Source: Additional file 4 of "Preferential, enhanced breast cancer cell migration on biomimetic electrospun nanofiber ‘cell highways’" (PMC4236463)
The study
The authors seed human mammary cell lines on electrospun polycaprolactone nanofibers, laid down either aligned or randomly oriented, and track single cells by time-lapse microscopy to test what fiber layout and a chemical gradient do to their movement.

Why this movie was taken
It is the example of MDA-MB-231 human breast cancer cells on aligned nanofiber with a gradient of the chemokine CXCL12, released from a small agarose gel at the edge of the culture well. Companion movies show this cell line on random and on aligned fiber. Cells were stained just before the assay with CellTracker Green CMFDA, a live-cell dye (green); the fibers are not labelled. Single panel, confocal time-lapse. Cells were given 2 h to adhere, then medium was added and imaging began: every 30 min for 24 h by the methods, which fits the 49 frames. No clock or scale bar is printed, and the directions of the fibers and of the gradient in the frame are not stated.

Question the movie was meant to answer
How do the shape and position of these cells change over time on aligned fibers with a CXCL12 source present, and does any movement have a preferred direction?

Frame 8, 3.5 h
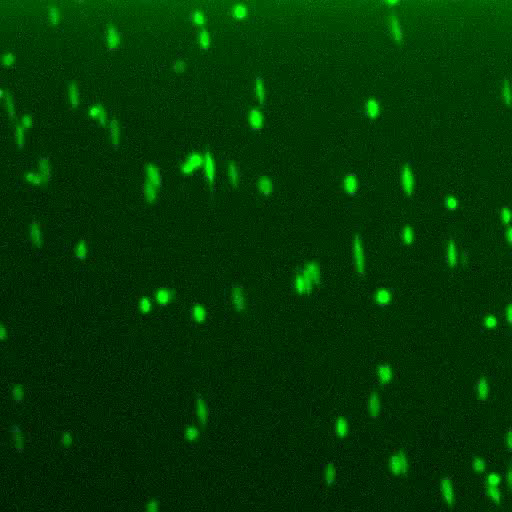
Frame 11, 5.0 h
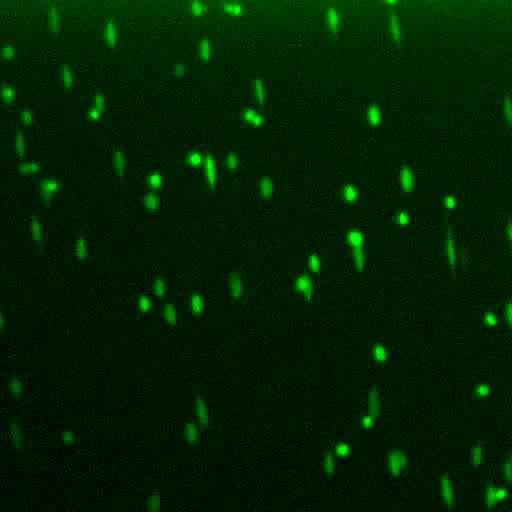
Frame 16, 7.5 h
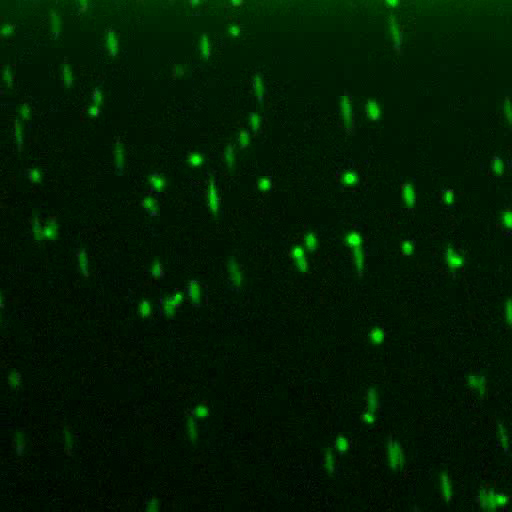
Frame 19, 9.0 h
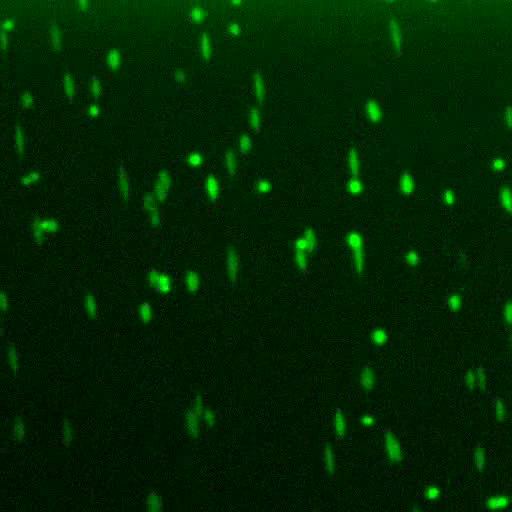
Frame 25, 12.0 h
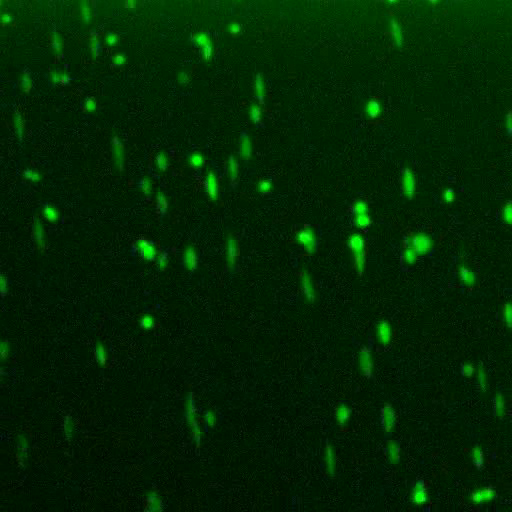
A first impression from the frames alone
A spindle drives a long-stationary round cell along the track and slows as it does so. Seen: the spindle advances away from the edge in steps of similar size from about 4.5 to 8.5 h. The round cell ahead has stayed nearly in place for eight hours and moves only once the spindle reaches it, always just ahead of it. The joint steps become smaller until they near the next cell pair at 10-11.5 h, where the spindle rounds up. Inference: this looks like a natural load test, with a fiber-guided cell pushing or carrying a weakly attached neighbour. Slowing could reflect mechanical load, crowding or the approach of rounding.

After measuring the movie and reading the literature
Moving cell and neighbour briefly travel together
In one encounter, a fibre-guided breast cancer cell met a round neighbour and the two moved on in line for about two and a half hours, but the neighbour had already been moving back and forth at similar speed, so the movie does not show that it was pushed or that the load slowed the first cell.

The tests that would decide the cause (force, adhesion or polarity readout, faster imaging) cannot be run on this movie. What can be checked is the motion, in one pair.

The encounter is real; its central premise is not. A spindle enters from the bright edge at frame 10, advances 14-23 px per half hour and reaches the round cell at frame 18 (8.5 h). Until frame 23 the two move in line, round cell in front, for about 50 px, while the spindle's steps shrink from 14.8 to 8.8 px. The run stops above the next pair.

The round cell was not a passive object lying still. Before contact it ranged over 31 px along the same axis and was elongated at frame 13. Its mean step before contact (8.7 px) is close to that during joint travel (9.9 px), and it moved 27 px away from the edge over frames 9-12 with the spindle more than 160 px off. What changed at contact is persistence: five steps one way, about 2% in random-sign draws, post hoc. Separation wanders between 17 and 28 px and the leader once outruns the follower. The pair ahead did not shift while the train abutted it at frames 23-28.

Joint travel occurred in 1 of 18 screened end-on approaches: 1 of 6 here and 0 of 12 in the aligned movie. Against my reading, 5 of 23 approached targets moved at least 15 px away and none came that far back, more than the 7-8% of unselected windows. That could be pushing, contact repulsion or identity swaps, and the screen cannot tell.

The slowing does not measure load. The first joint steps equal the spindle's own slowest unloaded steps, and fast cells lose speed with free track (10.4 to 4.1 px/frame) or with a cell ahead (11.6 to 2.9), partly by regression to the mean. This spindle in fact kept 61% of its speed. Fast isolated spindles did not slow field-wide, although the mean of all isolated spindles dipped.

I favour a short contact-following run by two motile cells (about 55%), over pushing (about 25%) and coincidence (about 20%). The source paper reports distances and velocities, not encounters (Figures 5 and 6). Chaining after collision on one-dimensional tracks is described in other cells. Interest is low.

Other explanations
1. Pushing or carrying a weakly attached neighbour (about 25%). For: the run begins with contact; the round cell is compact and ahead. Also for, and against my reading: over both movies 5 of 23 approached targets moved at least 15 px away and 0 of 23 moved that far back, while unselected 4-frame windows give 7-8% in the forward direction and 6-10% backward. By hand binomial this is about p=0.03, or 4 of 22 and about p=0.09 without this pair; tracks swap identity at close range and windows overlap. It fits pushing, contact repulsion or swaps alike. Against: prior motility, non-rigid spacing, and the pair ahead did not shift from frame 23 to 28 although the train abutted it. In the 6 other approaches here, 5 targets moved -10 to +8 px; the sixth (+29) had its mover reverse.

2. Coincident independent walks (about 20%). For: similar speed before contact. Against: five same-sign steps starting at contact.

Slowing. Load: the first joint steps (14.8, 14.5) equal unloaded steps of this spindle (13.9, 14.2), so no drop at loading is resolved; but the steps then decline steadily, so load is not excluded. Crowding or ordinary loss of persistence: here, fast cells (7 px/frame or more) go from 10.4 to 4.1 px/frame within 4 frames with free track (139 overlapping windows) and from 11.6 to 2.9 with a cell ahead (28). Half speed is kept in 44% against 32%; in the aligned movie 16% (82) against 3% (39). Part is regression to the mean. This pair's spindle kept 61% of its speed (18.2 to 11.1), so it slowed less than most. Field-wide slowing is not seen in fast isolated spindles (10.6 in frames 17-19, 10.9 in 19-23), but the mean of all isolated spindles fell from 5.1 to 4.1 to 3.6 over frames 17-27, so it cannot be wholly excluded.

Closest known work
Nearest opened: PMC5161303, a model of cell collisions on one-dimensional adhesive stripes with reversal, sticking, walk-past and chaining; it cites chains and trains seen in NRK-52E cells. Same: two cells meet on a line and move on together. Different: model, epithelial and neural crest cells, micropattern. Left as new: only one MDA-MB-231 pair on electrospun fibre with a round leader.
PMC3773336 (opened by search terms): neural crest collisions on 1D lines, with protrusion collapse and repolarisation. Same geometry, different outcome.
PMC5847236 (abstract only): model in which a moving cell shoves the resident cell. Same idea as the reader's inference, other system.
PMC7985374 (abstract only): MDA-MB-231 single cells and doublets in confinement. Same line, no collision pushing in the abstract.
PMC4236463 (source, read): no encounter analysis.

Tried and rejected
Stage drift or a display jump: rejected, registration is near zero in the interval. Identity swap at the 26 px jump in frames 15-16: judged unlikely, no other cell lies nearby in that column, though not proven at 30 min intervals. Automated collision table: a screen only, since close cells swap identity. Later shunting at frames 29-34 could be a second push, but the cells fuse and cannot be separated. Literature searches returned no closer open paper.

